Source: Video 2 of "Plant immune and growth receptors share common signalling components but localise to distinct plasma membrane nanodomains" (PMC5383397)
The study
The authors use live-cell imaging, particle tracking and co-localisation analysis to compare how two receptor kinases, the immune receptor FLS2 and the brassinosteroid (growth hormone) receptor BRI1, are arranged in the plasma membrane of leaf epidermal cells.

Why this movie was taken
It is part of the basic description of each receptor on its own; a matching movie shows FLS2-GFP. An epidermal cell of an Arabidopsis seedling cotyledon expresses BRI1-GFP under its native promoter; no treatment is mentioned. Single panel, one channel, filmed by variable angle epifluorescence microscopy (VAEM, related to TIRF), which images at or close to the plasma membrane. Colour is a 'fire' intensity scale (dark/blue low, yellow/white high), not separate markers. The paper says time series were processed with a spot-enhancing filter and contrast-adjusted, so spots are emphasised and brightness is not raw. 0.5 s per frame, 250 frames; printed clock from 0 to 124 s. Scale bar 5 µm.

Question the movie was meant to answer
How is BRI1-GFP distributed at the cell surface, and how does its signal behave in position and persistence over about two minutes?

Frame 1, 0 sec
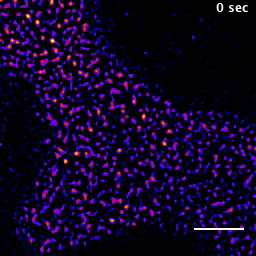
BRI1, the brassinosteroid receptor, sits in the outer plasma membrane of this cotyledon epidermal cell as many small, separate clusters. From other work, its extracellular leucine-rich repeats bind the hormone and recruit a SERK co-receptor such as BAK1. The paired kinase domains then signal inward to growth genes. BRI1 reaches the membrane by secretion and leaves by endocytosis, largely clathrin-mediated, while the cell wall and cortical cytoskeleton can restrict sideways movement of membrane proteins. The movie asks whether BRI1 clusters hold their positions, drift, or appear and vanish over two minutes.

With no treatment mentioned, this is probably the steady state under the seedling's own hormone. BRI1-GFP foci crowd the membrane across a branching area that fits a lobed pavement cell, often well under a micrometre apart, with no obvious large receptor-free patch inside it. Foci differ in brightness, so receptor number per cluster probably varies, although the spot-enhancing filter makes that only a rough guide and suppresses any diffuse BRI1. Short threads between foci may be unresolved neighbouring clusters or filtered noise. The dark flanks are probably membrane curving out of the illuminated layer, rather than cells lacking BRI1. One frame cannot show persistence, nor distinguish surface clusters from vesicles just beneath.

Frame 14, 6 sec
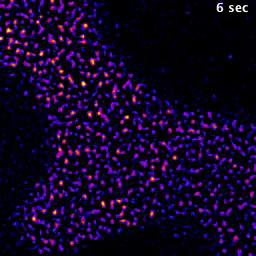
BRI1 is changing on two levels here: the receptor-rich membrane domain stays put, while the clusters within it change weight within seconds. The cell's lobed outline and its cluster density, about 1.1 per square micrometre, hold steady, so whole-cell drift or wholesale BRI1 loss does not explain the change. Only about a quarter of the foci bright at 0 are still bright at 6 seconds. Yet about 60% still have a focus within 0.2 µm, some three times what chance overlap would give, so much of the change is brightness shifting at retained sites rather than clusters leaving. One focus, toward the upper edge of the central area, stays in place for about five seconds, then dims.

The retained sites are probably BRI1 held locally, perhaps by wall or cytoskeletal contacts. Elsewhere, short-range diffusion or receptors joining and leaving clusters are plausible. Endocytosis and secretion could remove or add individual foci, but are probably too slow to replace a large share of the population in six seconds. Because foci are so crowded, neighbours can be mistaken for one another, and spot filtering amplifies noise, so true cluster turnover is probably slower than it appears.

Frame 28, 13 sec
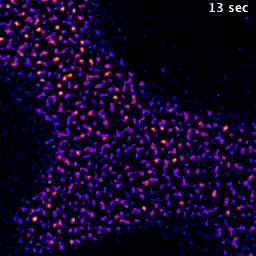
BRI1 clusters now look more anchored than the quick reshuffling of bright foci suggested. One cluster in the lower-left lobe stays in place from 6 to 13 seconds, dimming around 10 to 11 seconds and then recovering. Another, right of the cell's centre, also lasts throughout, shifting only slightly. A third, in the upper-middle of the cell, is bright at 6 seconds, inconspicuous at about 9, and bright again at nearly the same spot. So the loss of a bright focus need not mean its receptors have left; signal may fluctuate at a fixed site through receptor exchange, small changes in membrane height, or filtered noise.

Near the lower edge, several foci join into an arc, clearest around 10 seconds and mostly broken up by 13, probably neighbouring clusters too close to resolve.

Many other foci still cannot be matched, but cluster density and cell outline are unchanged. Nothing here identifies an endocytic or secretory event. Restraint by wall or cytoskeleton would fit the stable sites, though it remains untested here.

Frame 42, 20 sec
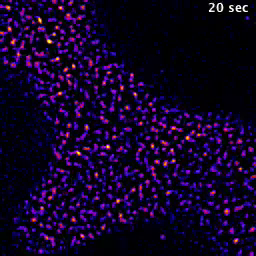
BRI1 is held at some membrane sites for many seconds while the signal there rises and falls. One cluster in the left-central part of the cell, modest at 13 seconds, brightens within about a second and stays at essentially the same place through 20 seconds, dimming only near the end. Receptors may have gathered at an existing site, though a small approach of the membrane toward the illuminated layer, or the filtering, could also raise the signal. A vesicle newly delivering BRI1 is less likely, since a focus was already there.

A second site in the upper lobe also brightens in place and persists. The lower-left cluster noted earlier is still recognisable at 20 seconds, extending that site's record to about 14 seconds. Just right of the first cluster, another focus wavers in shape and position without travelling far, consistent with confined movement.

Weaker foci still reshuffle too quickly to match, so these long-lived sites may not represent the whole population. Overall density is steady.

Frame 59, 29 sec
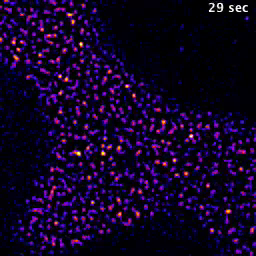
BRI1 is retained at several small membrane sites for the whole nine seconds, while the signal at each site varies. The left-central cluster, probably the one that had dimmed near 20 seconds, stays essentially in place and is brightest around 26 seconds, so that dimming was not lasting receptor loss. Right of centre, another cluster peaks near 22 seconds and keeps its position. A close neighbour remains distinct from it, particularly from 25 seconds on, with no merger. Just above this pair, a third site is bright at 22–23 seconds but weak by 29.

Free diffusion would probably have dispersed these foci, so local confinement is likely, though its cause is not visible. The fading site could reflect receptor exchange, slight membrane retreat from the illuminated layer or endocytosis; without a coat marker these cannot be separated. Many weaker foci remain untrackable, but the receptor-rich area keeps its outline and approximate cluster density, with no collective drift.

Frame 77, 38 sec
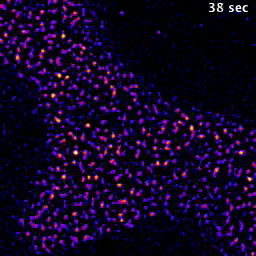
BRI1 remains confined at selected membrane sites, and the left-central cluster now gives the longest record: probably the same cluster since about 13 seconds. It dims near 32 seconds and recovers by 33, then shifts about 0.25 µm sideways between 33 and 36 while staying bright, and is still bright at 38. So confinement here is not strict: one cluster may have crept within a small zone, or two unresolved neighbouring sites may have traded weight. Repeated dips and recoveries still favour fluctuating receptor number or membrane height over removal.

Other sites differ. The bright cluster just to its right fades between 30 and 32 seconds and does not regain its brightness by 38, so receptors may have dispersed or been internalised, though membrane retreat would look similar. Above the left-central cluster, a modest focus brightens from about 33 seconds and persists. Below it, a second focus strengthens beside an established one at about 36 seconds, and the two stay separate, giving no sign of fusion.

BRI1 therefore shows site-to-site variation in persistence, without collective drift or clear loss of overall density. Weaker foci still cannot be followed reliably.

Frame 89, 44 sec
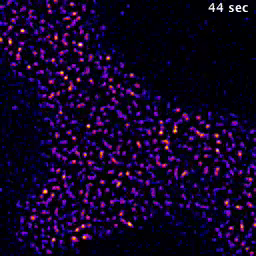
BRI1 sites keep their positions even as their signal rises and falls independently. The left-central cluster, the longest record so far, stays bright in place to 41 seconds, then dims steadily to a weak remnant by 44, ending a run of about 30 seconds. Because it has dipped and recovered before, this may be another fluctuation. Receptor dispersal, endocytosis, bleaching or slight membrane retreat are also possible, and one channel cannot separate them.

The focus above it remains bright at the same spot through 44 seconds, about 11 seconds since it brightened, and one below it also persists, peaking around 42–43. Neighbours responding so differently argue against a shared focus change or collective membrane movement, and favour local changes in receptor number or membrane height. To their right, another focus flares at 42 seconds and weakens within a second, more like brief clustering or noise than stable retention.

Cell outline and overall cluster density hold, so BRI1 is not being lost wholesale.

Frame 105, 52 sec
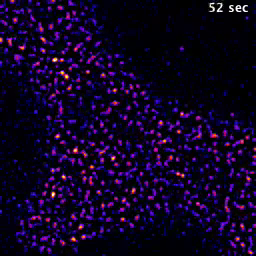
BRI1 remains anchored at scattered sites while neighbouring sites lose or regain signal on their own schedules. The left-central cluster, only a faint remnant at 44 seconds, is visible again by 46 and strong by 52, roughly 0.35 µm from where it stood before its sideways shift. It is probably the same cluster, so its fade was reversible, though recruitment at an adjoining site is possible.

Two close pairs, one in the upper lobe and one along the lower-left edge, stay recognisable and separate from 44 to 52 seconds, with no fusion or drift. Such stable spacing suggests each cluster is confined by something local, perhaps wall or cytoskeletal contacts.

In the right-hand arm, near its upper edge, an elongated focus holds its place to about 49 seconds and fades by 52. Right of the cell's centre, one cluster flares at 45–46 seconds and fades by 48, while its neighbour, already present, stays in place to 52. This could look like a hop, but two separate sites explain it better.

Receptor dispersal, endocytosis, bleaching or membrane retreat could cause these fades. Fewer bright foci remain in this arm, yet its outline and many weaker clusters persist.

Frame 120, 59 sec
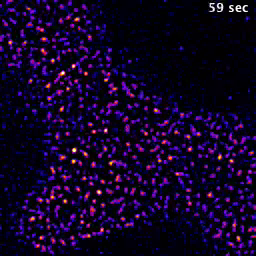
BRI1 is again held at fixed membrane sites with very different signal histories. A left-central cluster, at or near the site that had faded by 44 seconds, stays in place throughout and strengthens to become one of the brightest at 59. If it is the same site, the earlier fade was another reversible dip, arguing against photobleaching or permanent receptor removal there.

Lower in the cell's centre, a modest cluster persists, brightens by 57 seconds, dips at 58 and recovers by 59. Right of centre, another peaks around 54–56 seconds, then dims in place. Probably receptor number or membrane height fluctuates at these sites, while local confinement prevents spreading.

In contrast, a bright focus near the middle disappears between 53 and 54 seconds and does not return there by 59; dispersal, membrane retreat or endocytosis could explain this. A short row of foci, clearest around 57 seconds, has largely lost its pattern by 59, more like transient clustering or noise. Overall density and cell outline remain steady.

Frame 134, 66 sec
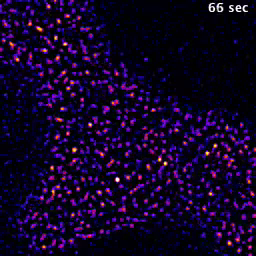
BRI1 builds up signal at one fixed site while neighbouring sites rise and fall independently. A cluster in the lower-centre of the cell, modest at 59 seconds, strengthens by 62 and is the brightest focus from about 64 to 66, without measurable movement. Because a focus was already there, receptors joining a confined cluster is plausible. A docked vesicle or slight membrane approach could also raise the signal, but the latter would have to be very local, since nearby foci do not brighten together.

The left-central cluster stays in place throughout, and the one lower in the cell's centre dims after 59 seconds yet remains detectable at 66. Right of centre, two neighbouring clusters keep their spacing to 65 seconds. One is then lost as a focus between them brightens; that focus was already visible beside both, so a hop is less likely than separate sites.

Another focus near the lower edge flares only around 62 seconds, probably brief clustering or noise. Overall density and outline persist.

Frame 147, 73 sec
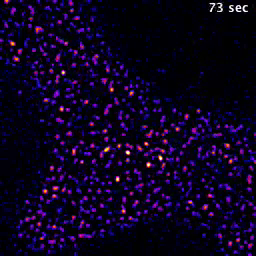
BRI1 keeps its fixed-site behaviour, now clearest around the middle of the cell. A cluster there that was modest at 66 seconds strengthens from about 70 and is among the brightest at 72–73, without appreciable travel, so receptors may be accumulating at an existing confined site. To its left, one focus weakens as another close by becomes dominant. The second was already faintly visible at 68 seconds, and both show at 71, so two adjacent sites fit better than a moving cluster.

The left-central cluster stays put but dims after 70 seconds. One near the upper edge of the central area holds position throughout, as does the lower-centre cluster, allowing for fluctuation. In contrast, a site in the upper part of the cell flares around 71 seconds and has faded by 73. Receptor exchange, slight membrane retreat or endocytosis could each explain that.

Such opposite changes among neighbours argue against a shared focus shift. The receptor-rich outline persists; the sparser bright foci at 73 are not yet evidence of BRI1 loss.

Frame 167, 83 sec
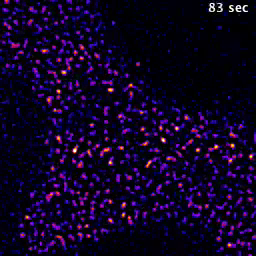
BRI1 at its most stable sites is held in place while its signal swings within seconds, even as the cluster population as a whole thins. A cluster on the left side of the cell's centre, modest at 73 seconds, brightens within about a second and stays bright without measurable travel to 83. In the lower part of the right-hand arm, another keeps its position while its signal rises again around 79–81 seconds. Such rises at one spot favour a persistent confined site with fluctuating receptor number or membrane height over fresh clusters arriving.

Right of centre, a close pair diverges: one member dips around 78–79 seconds, recovers by 81 and appears elongated at 83, perhaps overlapping a neighbour, while the other fades gradually. The lower-centre cluster, bright at 74 seconds, weakens by 76. The middle cluster also fades, so its earlier brightening probably was not lasting accumulation. Dispersal, endocytosis or membrane retreat remain possible.

The outline persists, but detectable clusters average about 0.96 per square micrometre, against about 1.14 in the opening seconds, and bright ones are about a quarter fewer than at 52–73 seconds. Bleaching or a slight focus change would do this as readily as BRI1 leaving the membrane.

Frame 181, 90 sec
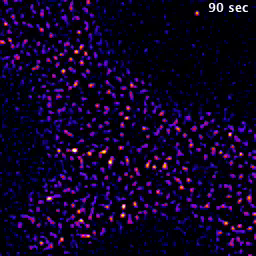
BRI1 keeps its strongest sites anchored for another seven seconds. The left-central cluster stays bright and essentially motionless, extending its bright run to about 16 seconds. A cluster to its right, nearer the cell's middle, also holds position, briefly elongating around 87 seconds. The lower-centre pair remains separate, although one member is inconspicuous at 89 before recovering, which again favours fluctuation at a confined site over departure.

Right of centre, one focus is bright at 85 but gone by 90, while another farther along the arm strengthens in place from 85 and fades after 89. Receptor exchange, membrane retreat or endocytosis could explain either loss. Many foci dim together near 84 and recover by 85, so that dip probably reflects focus or image scaling.

One isolated focus appears by 89 seconds in the dark flank, away from the receptor-rich area, and stays put through 90. It could be an intracellular compartment or a patch of membrane entering the illuminated layer, but its identity is unknown. Overall density and outline persist.

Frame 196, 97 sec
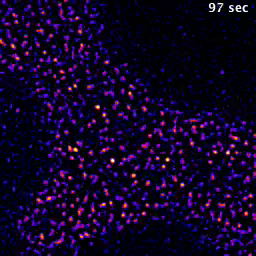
BRI1 continues to be retained at fixed sites, and neighbouring sites trade prominence without moving. The left-central cluster stays bright and in place to 97 seconds, extending its run to about 23 seconds. Right of centre, one cluster persists throughout while a partner beside it, evident by 92 seconds, strengthens around 95–96; they remain separate.

Just below them, a focus bright at 90–92 seconds dims as its neighbour peaks near 95, then brightens again by 97 as that neighbour fades. This resembles a receptor cluster hopping away and back, but both foci are visible at 92, so two confined sites with fluctuating receptor number or membrane height fit better. Similarly, an upper-middle site, modest earlier, brightens in place by 97.

The isolated focus in the dark flank goes out within half a second, by 91. It had held one spot at steady brightness for about three seconds, too consistently for random noise. A compartment briefly near the surface or a few fluorescent molecules switching off would fit, and nothing here shows that it is BRI1 in the plasma membrane. Overall density and outline persist.

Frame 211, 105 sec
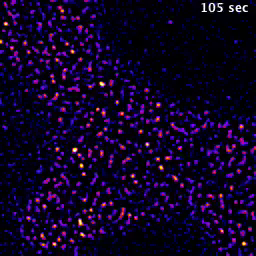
BRI1 is still held at fixed sites, and neighbouring clusters continue to alternate in strength without exchanging places. The left-central cluster stays bright and in place to 105 seconds, extending its run to about 31 seconds.

Right of centre, the upper member of a close pair dominates at 97 seconds, the lower at 99, the upper again by 102 and the lower at 104–105. Both are visible at 100–101, which strengthens the case for two confined sites rather than one hopping cluster. A second pair just below keeps its spacing while its lower member weakens, so the clusters neither merge nor drift apart.

Farther along the right-hand arm, a modest focus flares at 102 seconds and is lost by 104. Brief receptor gathering, a vesicle or noise could explain it. In the lower left, another is bright in place at 104–105.

An isolated focus in the upper dark flank holds position from 102 to 105 seconds, so a passing compartment fits less well there, though its identity remains unknown. Overall density and outline persist.

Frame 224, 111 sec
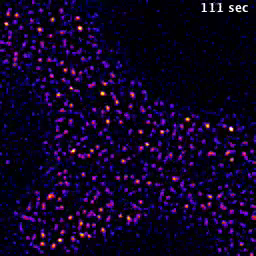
BRI1 remains confined at its strongest sites while weaker or brief foci come and go around them. The left-central cluster keeps its place to 111 seconds, dipping at about 107 and 110, so its record without measurable travel now reaches about 37 seconds. A cluster at the cell's centre also stays put, weakening near 107 and bright again by 109. An elongated one right of centre holds position throughout but dims gradually.

The close pair there no longer alternates: both members weaken by 107 and recover only partly. The focus just beside them flares at 110 and fades by 111. Receptor exchange or small changes in membrane height could explain these swings. At the lower end of the right-hand arm, a steady site fades after 108, while others along its upper edge brighten by 111.

The isolated focus in the dark flank is lost after 106, and others there last only a second or two, so none is evidence of a stable membrane site. Overall density and outline persist.

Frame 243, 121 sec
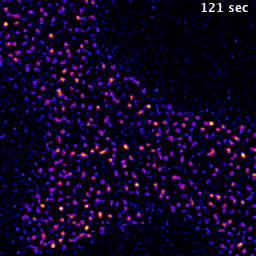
BRI1 is still held at long-lived sites, with receptor signal rising and fading at each on its own schedule. The left-central cluster weakens to about half between 114 and 117 seconds without vanishing, recovers by 118–120 roughly 0.2 µm from its earlier position, and is modest again at 121. If it is one cluster throughout, it has now lasted, with dips, since about 11 seconds. Of its neighbours in the row to its right, two strengthen in the last few seconds.

The brightest cluster of this interval, on the upper edge of the right-hand arm, stays fixed and strong until 116 seconds, then loses more than half its signal within about a second and does not return. In the lower-left lobe, another stays bright to 118 and halves by 119. Toward the upper middle, a third is bright at 113–117 and lost by 119. Such abrupt, isolated losses could be endocytosis, membrane retreat or receptors dispersing; without a coat or membrane marker they cannot be separated. A weak central site brightens by 121.

In the upper dark flank, one isolated focus stays put from 114 to 118 seconds, then goes, so not every signal there lasts only a second or two; its identity remains unknown. Overall density and outline persist.

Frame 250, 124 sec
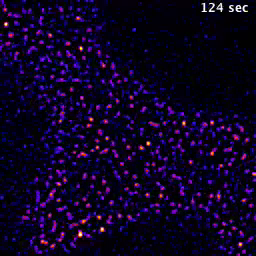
BRI1 ends the movie still arranged as discrete clusters in a receptor-rich domain with its starting outline, but the pattern of bright clusters has been almost wholly replaced. The left-central cluster, the most persistent in the cell, fades to a trace between 120 and 122 seconds and has not recovered by 124. It had been followable, with dips, since about 11 seconds. Its neighbour in the row persists, as does a site at the far end of the upper lobe. One on the right-hand arm's upper edge holds position but has lost about half its signal at the end.

At the cell's centre, one cluster fades by about 123 seconds while a site just to its right, faint at first, brightens within about half a second and stays. An elongated focus farther left is lost after 123. Receptor exchange fits these, though endocytosis or membrane retreat remain possible. Single-frame flashes on the left are probably noise.

The dimmer final frame follows a brighter one half a second earlier, so it is not itself evidence of BRI1 loss. Averaged over these seconds, cluster density is about 0.95 per square micrometre, down from 1.14, which bleaching or focus could explain. Local confinement accounts for the persistent sites; its cause remains unresolved.

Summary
BRI1 receives brassinosteroid at the cell surface. From other work, hormone binding recruits SERK co-receptors, while secretion and endocytosis supply and remove receptors. At 0 sec, BRI1 forms crowded, discrete clusters, about 1.1 per square micrometre, across a lobed epidermal cell. The cell outline persists to 124 sec without collective drift, but detectable clusters thin to about 0.95 per square micrometre, mostly between 60 and 83 sec.

Within this domain the bright pattern turns over gradually. Of bright clusters, about 70% still have a focus within 0.2 µm after 3 sec, half after 10 sec and a third after 20 sec, against about 14% by chance; by 100 sec little more than chance overlap remains. The long-lived sites are therefore a minority. The clearest, left of centre, can be followed from about 11 to 121 sec despite dips near 44, 72 and 116 sec. It shifts about 0.4 µm between 32 and 50 sec, then stays within about 0.2 µm to 113 sec, and fades by 122. Right of centre, close pairs alternate in strength around 97–105 sec without merging. Local confinement with receptor exchange is plausible; endocytosis and membrane height changes remain possible.

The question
The movie largely answers this for one cell. BRI1-GFP is distributed in many small clusters throughout the imaged membrane domain, clear at 0, 29, 66, 97 and 124 sec. Position is mostly conserved over seconds, with brightness changing more than place, and the pattern is largely replaced over one to two minutes. In the matching FLS2-GFP movie the pattern is more persistent: similarity after 10 sec is about 80% of its half-second value, against about 50% for BRI1. One cell each cannot settle whether that is the receptor or the signal quality. In root cells, photobleaching recovery likewise found only about 30% of BRI1-GFP mobile, and few clusters were seen to leave the membrane (PMC5256950). Filtering can hide diffuse BRI1 and exaggerate fluctuations. The falling cluster density could reflect bleaching, focus or display scaling, so it does not show receptor loss.

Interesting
First, BRI1 sites dim and recover in or near place, as at 32–33, 44–52 and 114–119 sec. Receptors may exchange at confined sites. I am moderately sure the sites recur, but unsure why their signal changes, and the left-central cluster's shift could be two neighbours trading weight. Raw intensities beside a uniform membrane marker would test membrane height; single-molecule tracking would test exchange.

Second, close pairs alternate without merging, most clearly at 97–105 sec. Separate confinement zones could keep them apart. I am moderately confident there are two sites, since both show at 100–101 sec. The wall is a good candidate: disturbing it speeds FLS2 and PIN3 movement (PMC6601011), while an actin inhibitor did not consistently change BRI1's distribution in roots (PMC5256950). Super-resolution tracking during plasmolysis or wall disruption would test this.

Third, isolated foci appear outside the receptor-rich area and hold one spot for seconds, as at 47–57, 88–90, 102–106 and 114–118 sec. They are too steady for random noise, but could be compartments carrying BRI1, briefly visible membrane or unrelated fluorescence; confidence is low. Unfiltered imaging with endosome and membrane markers, plus a non-GFP control, would separate these.

